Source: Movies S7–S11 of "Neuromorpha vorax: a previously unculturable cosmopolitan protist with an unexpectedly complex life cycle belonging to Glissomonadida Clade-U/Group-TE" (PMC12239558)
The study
The authors isolated this small glissomonad (Cercozoa) from maize root rhizosphere, grew it from single cells in soil-extract buffer with bacteriophage lysate as food, and described its cell forms and behaviour.

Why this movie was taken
It documents how cells behave around other cells or material. Unstained, unlabelled cells were filmed by transmitted light, in grey, through the bottom of culture wells on an inverted microscope. Clips should follow in number order: S7, a central granular cyst with small trophozoites around it; S8, a similar group; S9, a small trophozoite near an aggregate or cyst at the edge of a submerged coverslip; S10, gliders (flagellated cells) and a broken filopodium from a large trophic cell; S11, a group in the earlier mixed culture, which also held the protist Paratetramitus and bacteria. Exact clip boundaries are unsure. Scale bars in the first and last clips 5 µm; frame interval not given, no clock visible in the frames seen.

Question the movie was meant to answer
What do the small cells do around the cyst or other object in each clip, and do the cells or the object change over time?

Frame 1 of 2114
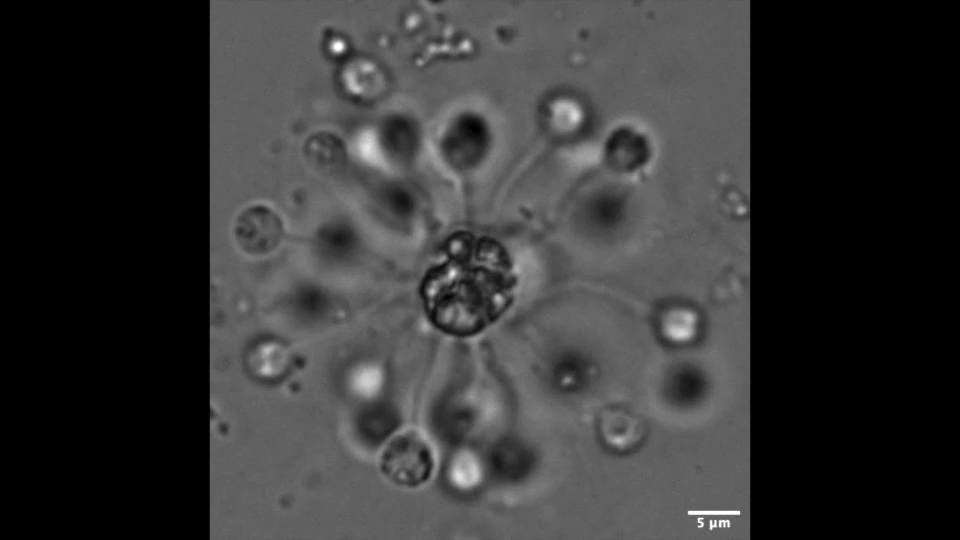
Small *Neuromorpha vorax* trophozoites have gathered around a single larger cyst, and many appear tethered to it or to its immediate surroundings. The cyst, about 10 µm across, has a dark, sharp outline and is packed with refractile granules and rounded compartments, which could be stored reserves, undigested food or internal divisions. Around it sit some twenty rounded cells, roughly 4–5 µm wide, several holding granules or vacuoles. Thin threads run from a number of them toward the cyst, spanning about 10 µm or more. Some cells look bright and others dark because they lie at different heights, so the group is probably a three-dimensional shell, not a flat ring.

Glissomonads are typically small biflagellates that glide on a trailing posterior flagellum, and many also extend pseudopodia to feed; cysts are generally their resting stage. These threads could therefore be filopodia or flagella, and without labels this frame cannot say which, nor which cell made them.

The radial order suggests that the cells are attracted to or anchored at the cyst, perhaps to feed on it. They could instead have emerged from it, or simply attached to a convenient surface. The film can test whether they pull, swing, arrive or leave, and whether the cyst loses contents. One still shows neither movement nor feeding.

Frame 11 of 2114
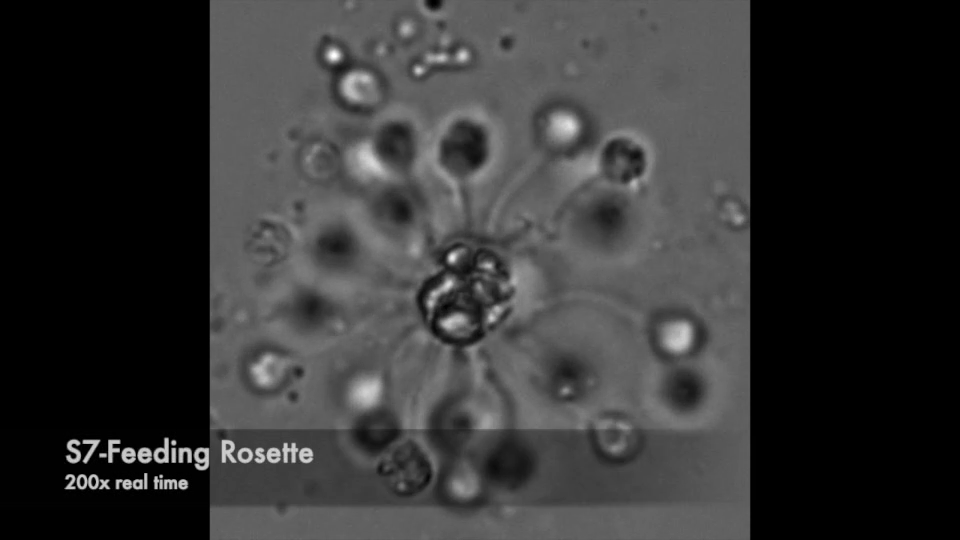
The trophozoites hold their stations around the cyst, so this looks like a stable, tethered arrangement and not a passing crowd. The caption gives 200x real time, so at ordinary playback rates these ten frames would span roughly a minute. Over that time no cell arrives or leaves, and the clearest threads keep their course toward the cyst. The whole field, debris included, shifts together, which is drift and not locomotion.

The trophozoites are nevertheless active inside: granules in the lowest and leftmost cells change pattern, probably through cytoplasmic movement or rotation of the cell, though a slight focus change contributes. The leftmost cell also moves about 1 µm closer to the cyst as its thread fades from view. Its tether could be shortening, or the cell could be swinging in depth.

The authors' title, "Feeding Rosette", favours feeding over emergence from the cyst. These frames do not yet show it: the cyst keeps its outline and compartments, and nothing visibly passes along a thread.

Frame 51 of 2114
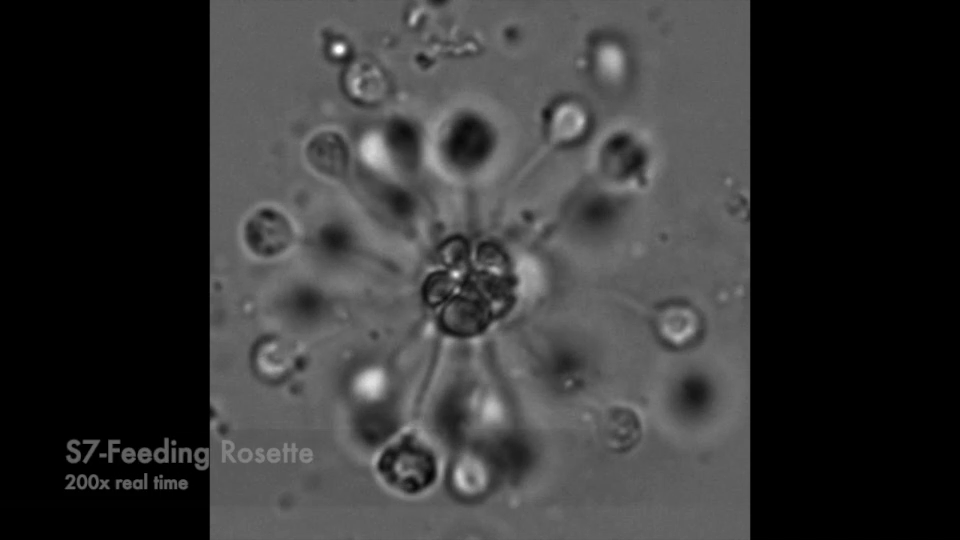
The rosette stays anchored. Over what is probably four to five minutes of real time, the trophozoites keep their places around the centre, and a change of focus now shows how they are attached. The upper-left cell is drawn out into a teardrop whose point continues into a thread, and the cells at the upper right and bottom also meet threads running inward. This suggests that the threads belong to the outer cells, as filopodia or flagella, although their tips cannot be followed into the centre.

The central body now resolves into about five or six rounded units. It could be a cyst divided internally or a tight clump of several cells, so "single larger cyst" was too firm, and much of the bright granularity was a focus effect. The units appear with the refocus, so they are not evidence of division or digestion. The leftmost cell has not kept moving inward, which weakens the idea of a shortening tether. A blurred cell newly seen at the upper right could be an arrival.

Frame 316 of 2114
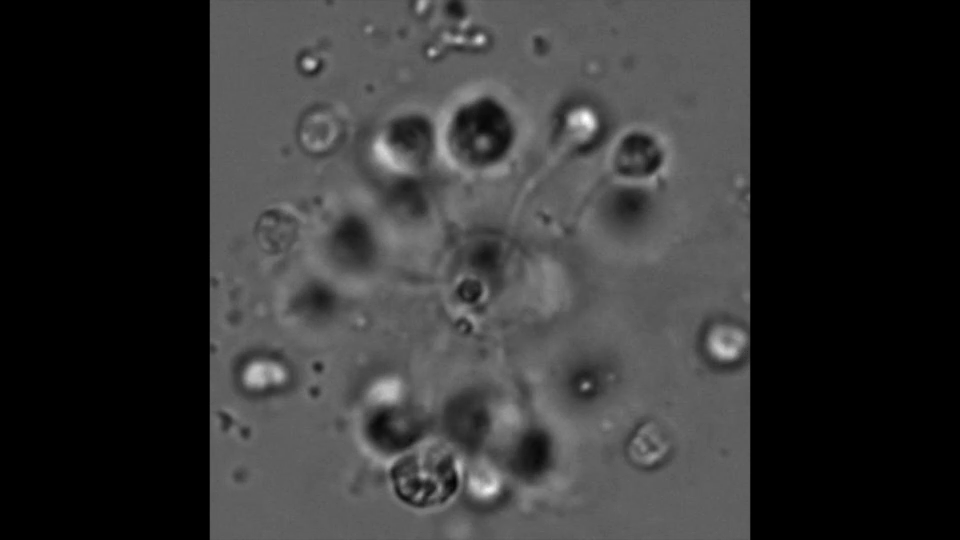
The rosette is emptying its centre while some of its outer cells grow, which is the strongest sign of feeding so far. Over what is probably about half an hour, the packed units shrink and disappear in turn: five or six become about four, then two, then one compact body inside a pale ring, and finally a faint outline with two small remnants. The units never return as focus shifts, so this loss is real. The ring matches the original body in size and is probably an emptied wall, which favours a subdivided cyst over a bare clump.

The large lower trophozoite, about 5.0 µm wide at the start, reaches about 6.1 µm, which would be nearly twice the volume, and one at the opposite pole widens from about 5.5 to 5.9 µm. A third stays near 4.4 µm, so this is not simply a focus effect. The growth fits uptake through the threads, although no cargo is visible and lysis or leakage of the contents remains possible. No cells emerge from the centre, which weakens excystment.

As the food runs out, the lower threads become hard to see, the uppermost-left trophozoite has gone and several others sit farther out, probably the start of dispersal. The blurred upper-right cell soon vanished, so it was no lasting arrival.

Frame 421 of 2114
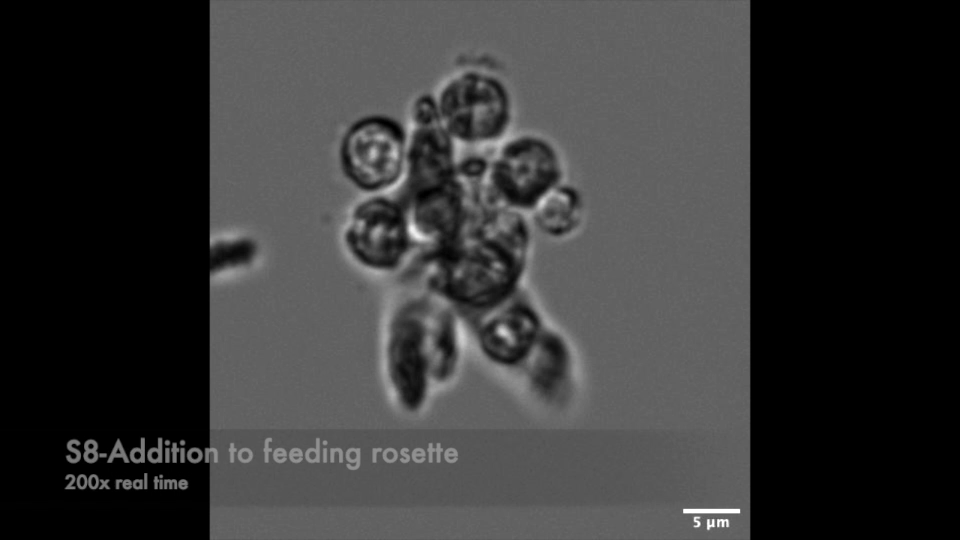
The first rosette breaks up once its food is gone: of some twenty trophozoites, about eight leave within probably six to eight minutes. Cells on the right and lower right go first, then those on the far left; one becomes irregular and amoeboid before it disappears, and an elongated cell with flagella appears at the edge of the view soon after. This suggests that some feeders detach and turn into flagellates to travel on, although the change itself is not caught. About ten stay, mainly the largest, and threads from the upper-right and lower cells still run toward the centre for part of this time.

The emptied wall remains as a smooth round shell, about 9–10 µm across, with two small remnants. It keeps its shape without its contents, which fits a stiff cyst wall better than a bare clump. One blurred dark body shifts from overlapping the shell to lying beside it; it could be a trophozoite at another depth or a last unit slipping out, so emergence is not fully excluded.

The film has now cut to S8, a different group. Here granular trophozoites, about 6 µm wide, press directly against a crowded central mass, and others nearby are drawn out to roughly 10 µm, probably along their attachments. The title promises an "addition"; the rod-shaped body entering from outside is either a recruit or a bacterium, and only its movement will tell.

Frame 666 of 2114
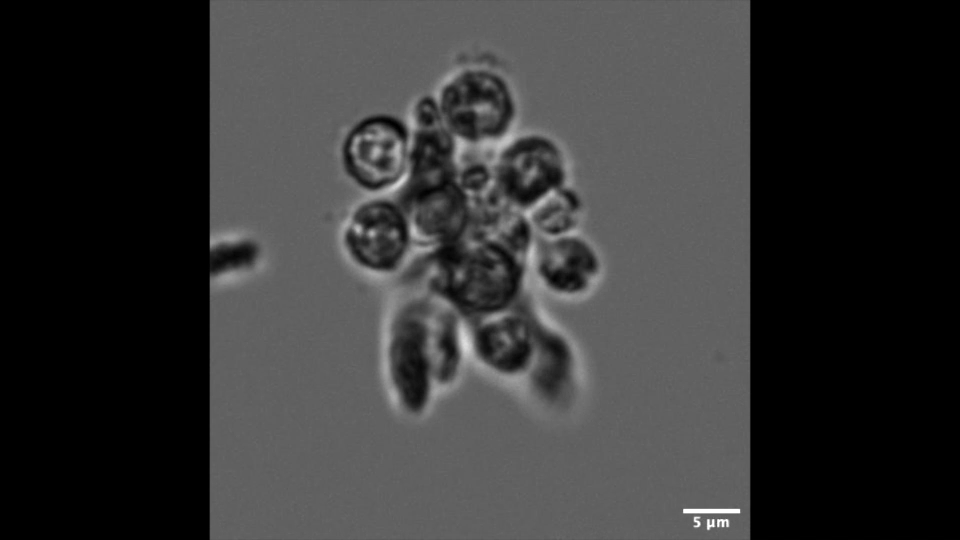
The rosette gains a member, and it probably arrives as a glider that then changes form. About a minute into the clip a slender cell with two long filaments enters, surely a flagellated glider, and over probably three to four minutes one such cell is seen at station after station around the rosette, including right against its members. A rounded cell about 5 µm wide then stands beside the lower flank where the glider was last heading. Only one free cell is visible at a time, so this is probably the same individual searching the group, stopping and rounding up.

Within half a minute a thin thread links it to the group, so attachment comes before the final approach. It then moves about 5–6 µm inward over several minutes and stays beside the central mass, perhaps hauling on the thread. A long curved filament loops on its outer side, probably a flagellum being kept or withdrawn, and fades once it settles. Chemical attraction is plausible but untested.

A second glider later crosses the edge of the view without joining, so passing near is not enough. The other members hold position for nearly half an hour while their granules and vacuoles keep shifting. The central mass does not empty as in S7, so feeding is not shown here. The rod-shaped body stays put and was not the recruit I considered.

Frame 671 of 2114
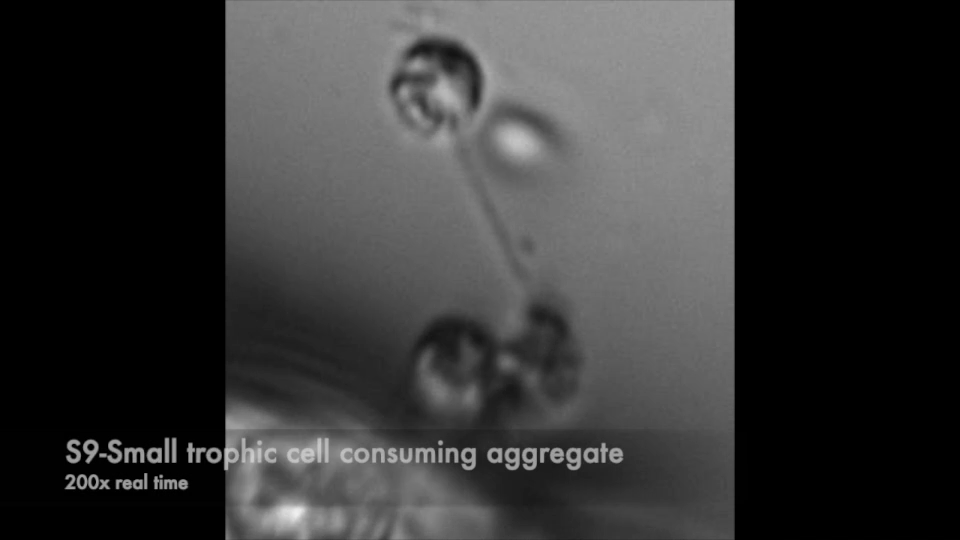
The feeding arrangement of the rosettes now appears in its simplest form, because the film has cut to S9, where one trophozoite is tethered to a small aggregate beside the coverslip edge. The thread leaves the side of the cell facing the aggregate and runs almost straight for about two cell diameters, so this cell probably owns it. Its straightness suggests a taut or stiff filopodium, though a flagellum is not excluded. The aggregate has at least two bodies, one rounded and one more granular, which could be cysts or clumped cells.

The trophozoite holds its place, probably for only seconds to tens of seconds, while its internal pattern changes, consistent with shifting vacuoles or slight rotation. The rounded body may be settling slightly away from its granular neighbour. A blurred body newly beside the trophozoite is probably passing at another depth. The small speck by the thread stays put, so it is not evidence of transport. "Consuming" is the authors' reading; neither body has visibly shrunk yet.

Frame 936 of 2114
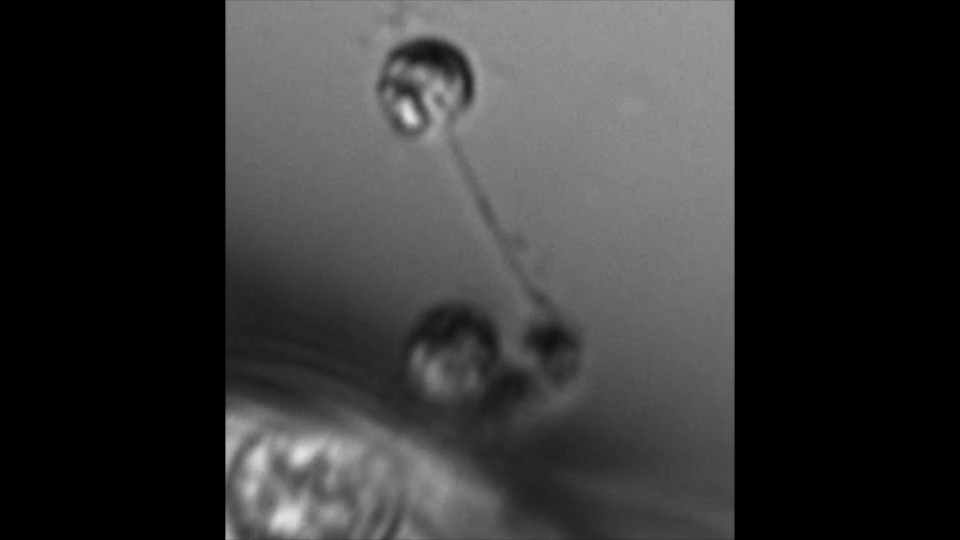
The trophozoite is probably feeding on the granular part of the aggregate, the body its thread touches. Over about half an hour, if the earlier time estimate holds, that body goes from an elongated, irregular mass to a compact remnant roughly two-thirds as long, most clearly in the later part. The rounded body beside it stays about the same size though its focus softens, so the loss is local.

The thread stays nearly straight and its visible part lengthens, reaching the remnant while the cell barely moves. It therefore does not reel the prey in. Dark thickenings appear at different points along it, the first hint of cargo, but direction cannot be read, and they could be membrane swellings or focus effects. A bright compartment becomes prominent in the trophozoite late on. It could be a food vacuole, but rotation could also expose one already there.

The blurred passer-by moves past the aggregate and leaves. The gap I attributed to the rounded body settling away is better explained by shrinkage of its granular neighbour.

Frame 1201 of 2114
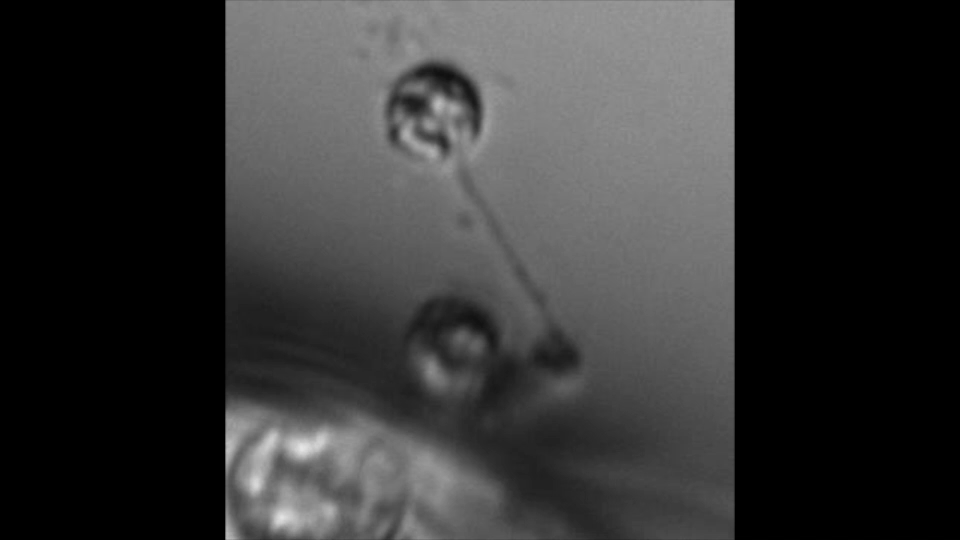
The trophozoite probably keeps draining the same prey while it puts out new branches to search at the same time. Over perhaps another half hour, the body at the end of the thread shrinks from a rounded, two-lobed remnant to a small dark cap roughly half as deep, and the fainter piece beside it also fades. The rounded neighbour keeps its size, so the loss remains selective, although softer focus on the aggregate exaggerates it.

Fine side branches grow from swellings on the taut thread, reach about half to one cell diameter and withdraw within a minute or two. Later a separate beaded process leaves the cell near the base of the thread, reaches roughly two cell diameters and shortens over several minutes. Branching and rapid withdrawal mark these as filopodia and argue against a flagellum for the feeding thread itself.

The swellings recur along the thread, some exactly at branch points, so they may be cytoplasm or membrane for new arms as easily as prey material; their direction is unresolved. The trophozoite creeps about a quarter of its diameter toward the remnant while the thread stays straight, which slight retraction or a loosened hold could explain. The bright compartment changes shape without steadily growing, and the cell does not visibly swell, so uptake remains inferred.

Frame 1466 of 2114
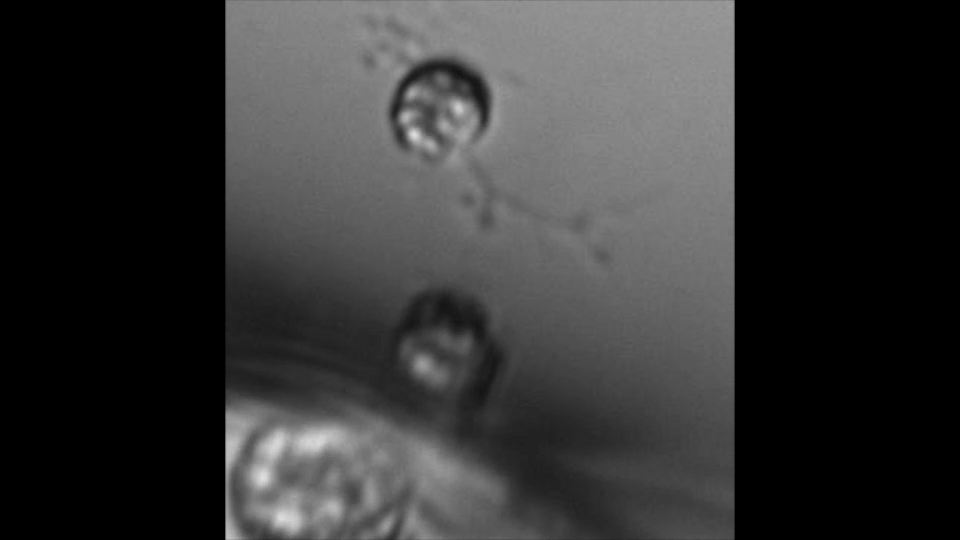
The trophozoite releases its prey and turns fully to probing with the branched protrusions it had begun to make while attached. A long, wavy side branch first grows from the thread while its tip still touches the remnant, and large swellings form on the thread near the cell. Over perhaps the first fifteen minutes of this interval, the thread thins, swings toward the rounded neighbour and shows less of its length. Within about five minutes more, the straight line is gone, and its outer part seems to become fine branches with small swellings that reach into open water. They then change layout repeatedly, so they are remodelled and probably searching. The feeding thread and the searching arms therefore look like one filopodial system, not two different structures.

The prey remnant dwindles to a thin dark band against the neighbour's flank, perhaps a collapsed wall, though focus blurs it. Depletion or loss of tension could have prompted release. The swellings persist without prey attached, which weakens my reading of them as cargo.

The neighbour moves about a third of its diameter toward the trophozoite, then partly back, without shrinking. Fine processes from the branching base later reach or nearly reach it for minutes at a time, so a filopodium may also have tugged it earlier, or it simply came loose.

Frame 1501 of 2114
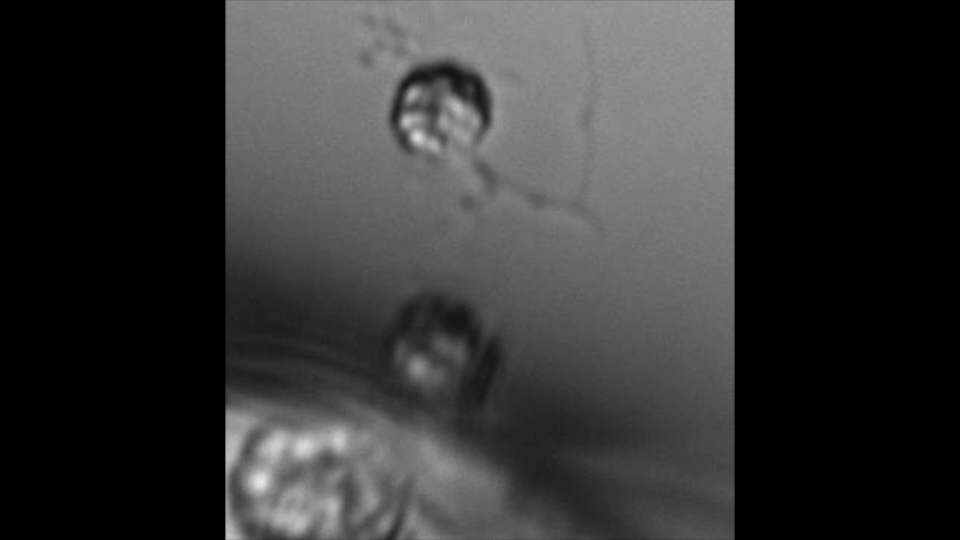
The trophozoite is still searching the water around it, and its filopodia now extend, branch and withdraw within what is probably about four minutes. The main filopodium first loses its fork and lengthens into a smooth curve well over two cell diameters long. A side branch then appears near a swelling and within about a minute reaches roughly 1.5 cell diameters, while the main tip beyond it shortens to a stub. Part of this could be a filopodium swinging into focus, but growing one branch while withdrawing another fits cytoskeleton and membrane being shifted between arms.

The swellings sit at different points along the filopodium, one of them at the new branch point. With no prey attached, they are probably mobile packets of cytoplasm or membrane that can feed branching.

A second, shorter process briefly points toward the rounded neighbour, then shortens. The neighbour is not drawn in and keeps its size, so no new capture is visible.

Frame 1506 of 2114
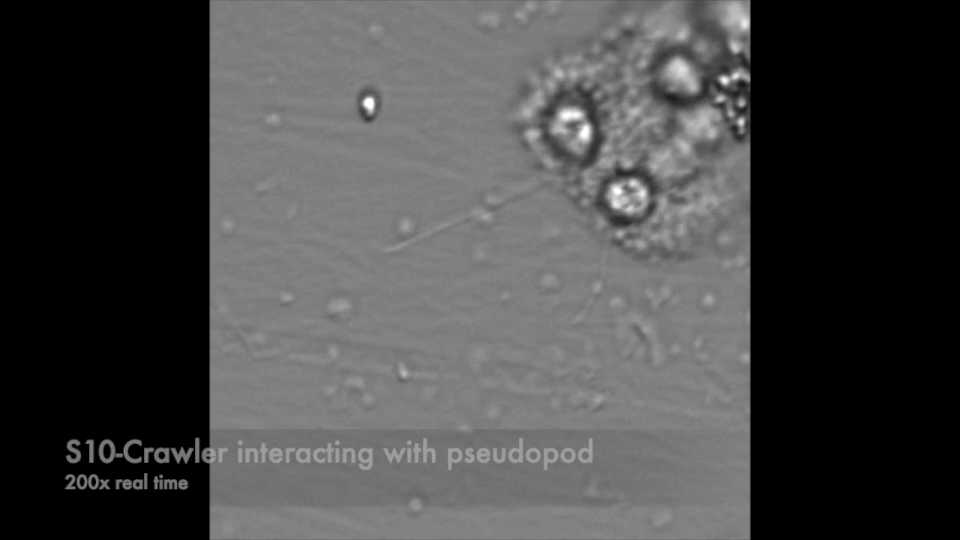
The S9 trophozoite was still probing in its last view, with no second capture. The film has now cut to S10, where three refractile rounded bodies lie within or against a granular mass. In the same study's clip titled "Large trophic cells", such cells are round and refractile and send out long branching filopodia, so the rounded bodies are probably trophic cells and the granular mass may be particulate material they sit in. A straight process runs from the edge of the mass along the surface, with a swelling partway along. A thinner process may leave the lower side. They are probably the filopodia that the title calls "pseudopod", spread to search for food. The background mentions a broken filopodium, but no break shows yet.

The "crawler" is not clearly in view. In the study's other crawler clip it is a flagellated cell about 5 µm wide that rounds up and handles a particle with thin processes. Here only small refractile bodies and debris lie away from the mass. Over what is probably tens of seconds the long process does not move, so no contact or response is visible yet.

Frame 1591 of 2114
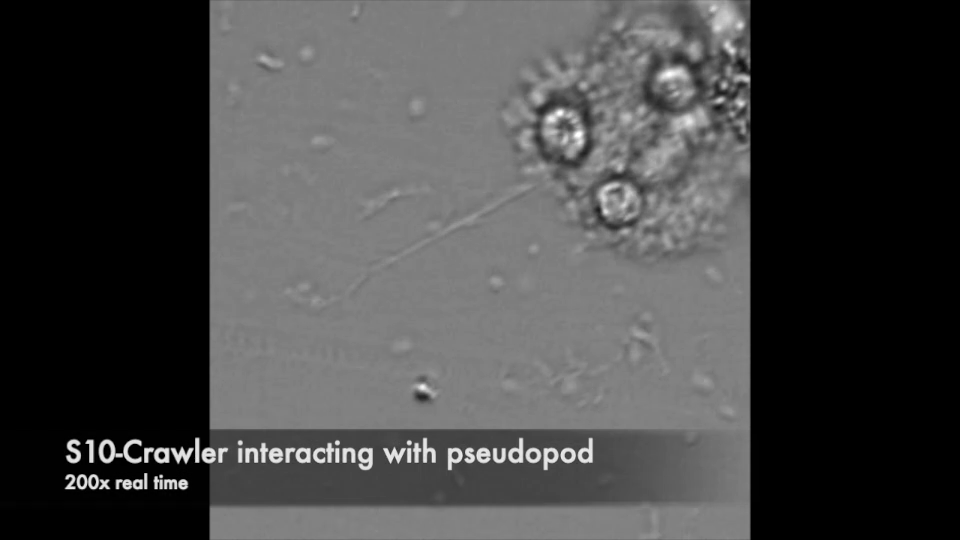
A trophic cell in the granular mass, probably the rounded one nearest the base, extends its long filopodium, whose free end repeatedly bends and seems to fork, consistent with a probing tip. Over what is probably about nine minutes it lengthens by roughly half. Its proximal part stays fairly straight, suggesting stiffness or tension, while the tip remodels, probably through cytoskeletal growth and membrane supply. The irregular swellings now at the tip could be branching or captured debris. The thinner lower process is no longer clear, perhaps withdrawn or out of focus.

A compact refractile body away from the mass first jitters and shifts slowly, then, if it is the same one, appears on the other side of the distal filopodium within about half a minute. It shows no flagellum, so it could be a loose particle, a bacterium or a small cell rather than the crawler. Its path probably crosses near the filopodium, but no contact or capture is visible, and the filopodium remains unbroken.

The rounded body deepest in the mass gains a faint line across its middle late in this interval, perhaps the first sign of a division plane.

